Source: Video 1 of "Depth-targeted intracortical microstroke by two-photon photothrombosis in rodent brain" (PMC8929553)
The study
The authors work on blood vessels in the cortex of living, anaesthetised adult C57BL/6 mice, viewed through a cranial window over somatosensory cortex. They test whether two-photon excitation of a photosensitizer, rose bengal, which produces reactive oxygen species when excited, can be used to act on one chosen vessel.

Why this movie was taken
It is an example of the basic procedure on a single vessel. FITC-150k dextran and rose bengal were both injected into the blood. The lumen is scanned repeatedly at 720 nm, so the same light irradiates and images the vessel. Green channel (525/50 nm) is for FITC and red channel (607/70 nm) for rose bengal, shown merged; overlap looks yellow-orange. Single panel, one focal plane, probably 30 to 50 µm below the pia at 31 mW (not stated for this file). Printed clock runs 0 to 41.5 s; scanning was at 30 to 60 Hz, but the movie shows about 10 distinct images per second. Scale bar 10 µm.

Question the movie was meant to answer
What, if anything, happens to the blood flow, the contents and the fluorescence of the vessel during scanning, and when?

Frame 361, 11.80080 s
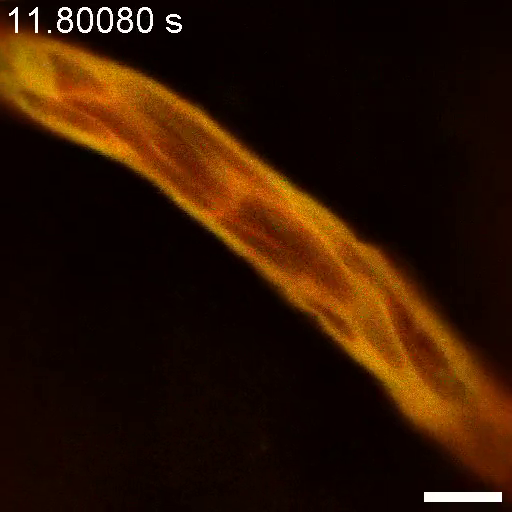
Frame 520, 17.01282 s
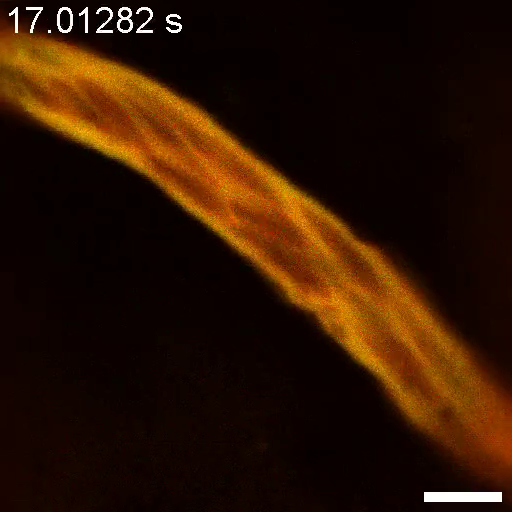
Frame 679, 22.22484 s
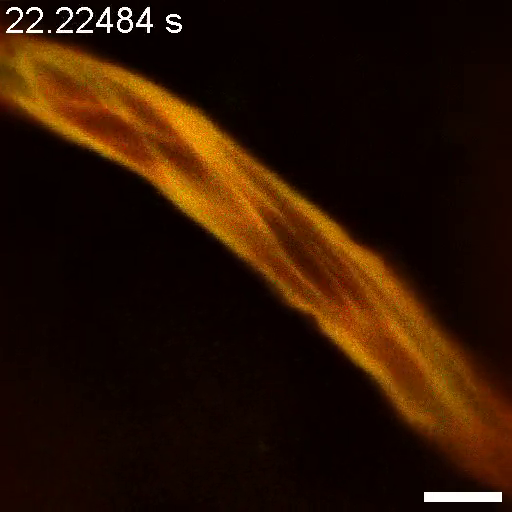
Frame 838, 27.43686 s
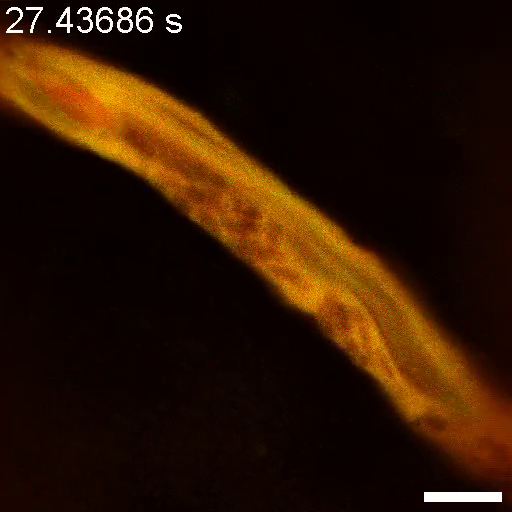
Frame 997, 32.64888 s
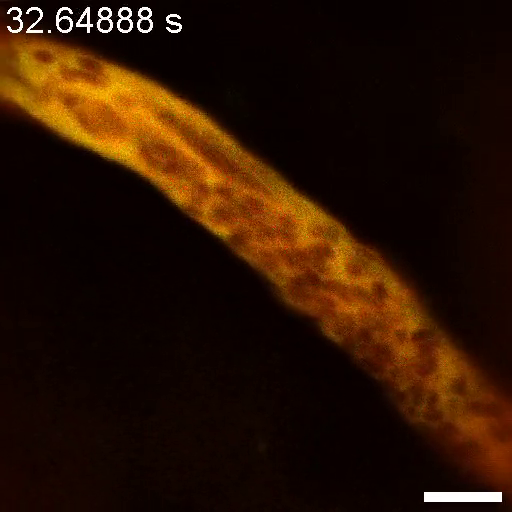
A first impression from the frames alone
Adhesion comes in two waves separated by a clean wall, although irradiation continues. Seen: small bodies line and roll along one wall from about 17.4 s (frames 543, 579) and are gone by 21.3 s. The wall is then lined by plasma with streaming red cells (frames 652 to 760), until a second wave from about 25.4 s (frames 796, 832) grows into the occlusion. A steadily accumulating endothelial injury would predict steadily increasing adhesion, not about 4 s of clean wall. Inference: an aborted first wave fits reversible early platelet or red-cell tethering, followed by a second state with firmer bonds (endothelial von Willebrand factor or P-selectin release, or platelet integrin activation). Alternatively, sticky cells arrive in discrete bursts from upstream. Neither mechanism is labelled.

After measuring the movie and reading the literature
First platelet-like clump leaves before the clot forms
In the one irradiated mouse brain vessel filmed sharply enough to tell, a first small clump of probable platelets crept along one wall and out of focus, leaving the visible part of that wall clear for about 4 to 4.5 seconds before later bodies slowed, stopped and grew into the blockage.

What could not be tested comes first: there is one resolvable vessel, no z-stack, no platelet label and no receptor blockade. The sequence is seen once; its cause is untested.

In that vessel (1 of 1), small dark bodies, 1.5-3 um by eye and most likely platelets, appear mid-field on the inner wall from about 15.7-16 s. They form a clump that creeps downstream at about 7 um/s and leaves the in-focus segment near 20.5 s. It is followed into the blurred end of the vessel and lost there by 22 s. It therefore left rather than dissolved in view.

The wall in focus is then clear for about 4-4.5 s. Persistent dark area, 14.8 um2 at 18.5-20 s, is 0.4-1.6 um2 from 20.5 to 25 s, against 0.26 before 15 s, and reaches 19.4 at 26-27 s. Both humps and the trough appear at all nine settings, although the shortest window makes the first hump weak. The residue is a little above the early mean, mostly at the wall edge near the upstream end; close-ups show no discrete body there up to 24.98 s, but a start of wave 2 from 24.5 s is possible. From 25.2-25.4 s new bodies appear near the upstream edge and downstream. The tracked upstream ones decelerate and pile up; a downstream one halts and then leaves view at 27.8 s.

Lower-wall drift is 0.15 um or less through 25 s. Mid-lumen flow shows no large slowing before 28 s, by a coarse measure, while the vessel narrows slightly.

Mobile-then-firm platelet adhesion fits best, but the reader's argument against gradually building injury fails: rising stickiness with one early clump rolling away gives the same trace. A switch involving VWF, P-selectin or integrin is conjecture, and bursts from upstream remain possible for wave 2. Video 2 is too coarse to help and the other three movies are depth stacks.

Figure 1(c) arrows the first bodies at 00:17 as platelets starting to attach, then jumps to 00:37; the text implies continuous progress. Figures 2, 3 and S1 do not show adhesion over time. Transient GPIb-VWF adhesion before integrin stabilisation is established (PMC6763557), and platelet rolling on mouse arterioles is known (PMC3665258). What remains new is the timed sequence in this single vessel: the arrowed group had left the in-focus segment before the lasting accumulation began. Counting wall bodies in the authors' other 83 occluded vessels would show whether this is usual.

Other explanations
1) Gradually rising stickiness with sparse random capture, one early clump happening to roll off: about 45%; fits everything seen and cannot be separated with one vessel. This defeats the reader's claim that steady injury predicts no gap. 2) Discrete change in bonds (GPIb-VWF first, integrin or P-selectin later): about 25%; deceleration fits, nothing molecular tested. 3) Sticky bodies arriving in bursts from upstream: about 20%; wave 2 first shows near the upstream edge, but wave 1 first shows mid-field and another body appears near 66 um at 25.3 s. 4) Bodies still attached out of plane in the gap: about 10%; the clump is lost in the out-of-focus end by 22 s, and dark bodies are seen near that end at 16.3-16.7 s, no z-stack. (1-4 sum to 100%; mobile-then-firm behaviour is compatible with 1, 2 and 3.) Artefacts: wall drift, lower edge moves 0.15 um or less through 25 s; repeated kept images, none. Bodies being red cells: unlikely for wave 1 by size, unlabelled.

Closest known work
PMC6763557 (review, opened in passages) is nearest in mechanism: GPIb-VWF bonds are short-lived and give transient adhesion with stop-and-go motion, labile platelets translocate downstream, and integrin alphaIIb-beta3 later stabilises aggregates. Differs: largely about VWF and shear, no rose bengal brain vessel, no timed clear interval in the passages read. PMC8929553 (source, opened): same vessel, same first attachment, no departure or gap. PMC3665258 (opened in passages): transient platelet rolling on mouse arterioles, with ferric chloride thrombosis measured separately. PMC6191445, PMC5576334: seen as search openings only. Left as new: only the timed sequence in this vessel, a first clump leaving and about 4-4.5 s of clear in-focus wall before the lasting accumulation. Eight searches found no such record; open-access titles and abstracts only.

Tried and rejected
Per-frame dark occupancy: too noisy from passing red cells. Three-image persistence: also partly swamped. Upper-wall dark rise at 22-26 s as continuing adhesion opposite: most likely an edge effect, since that edge moves inward and no row of bodies is seen there, though a single dark spot appears at frame 751. Flow stop before wave 2: not found with a coarse proxy. Video 2 kymograph: plasma brightens at about 26-27 s and stalled dark zones follow; single bodies unresolved, so neither support nor refutation.

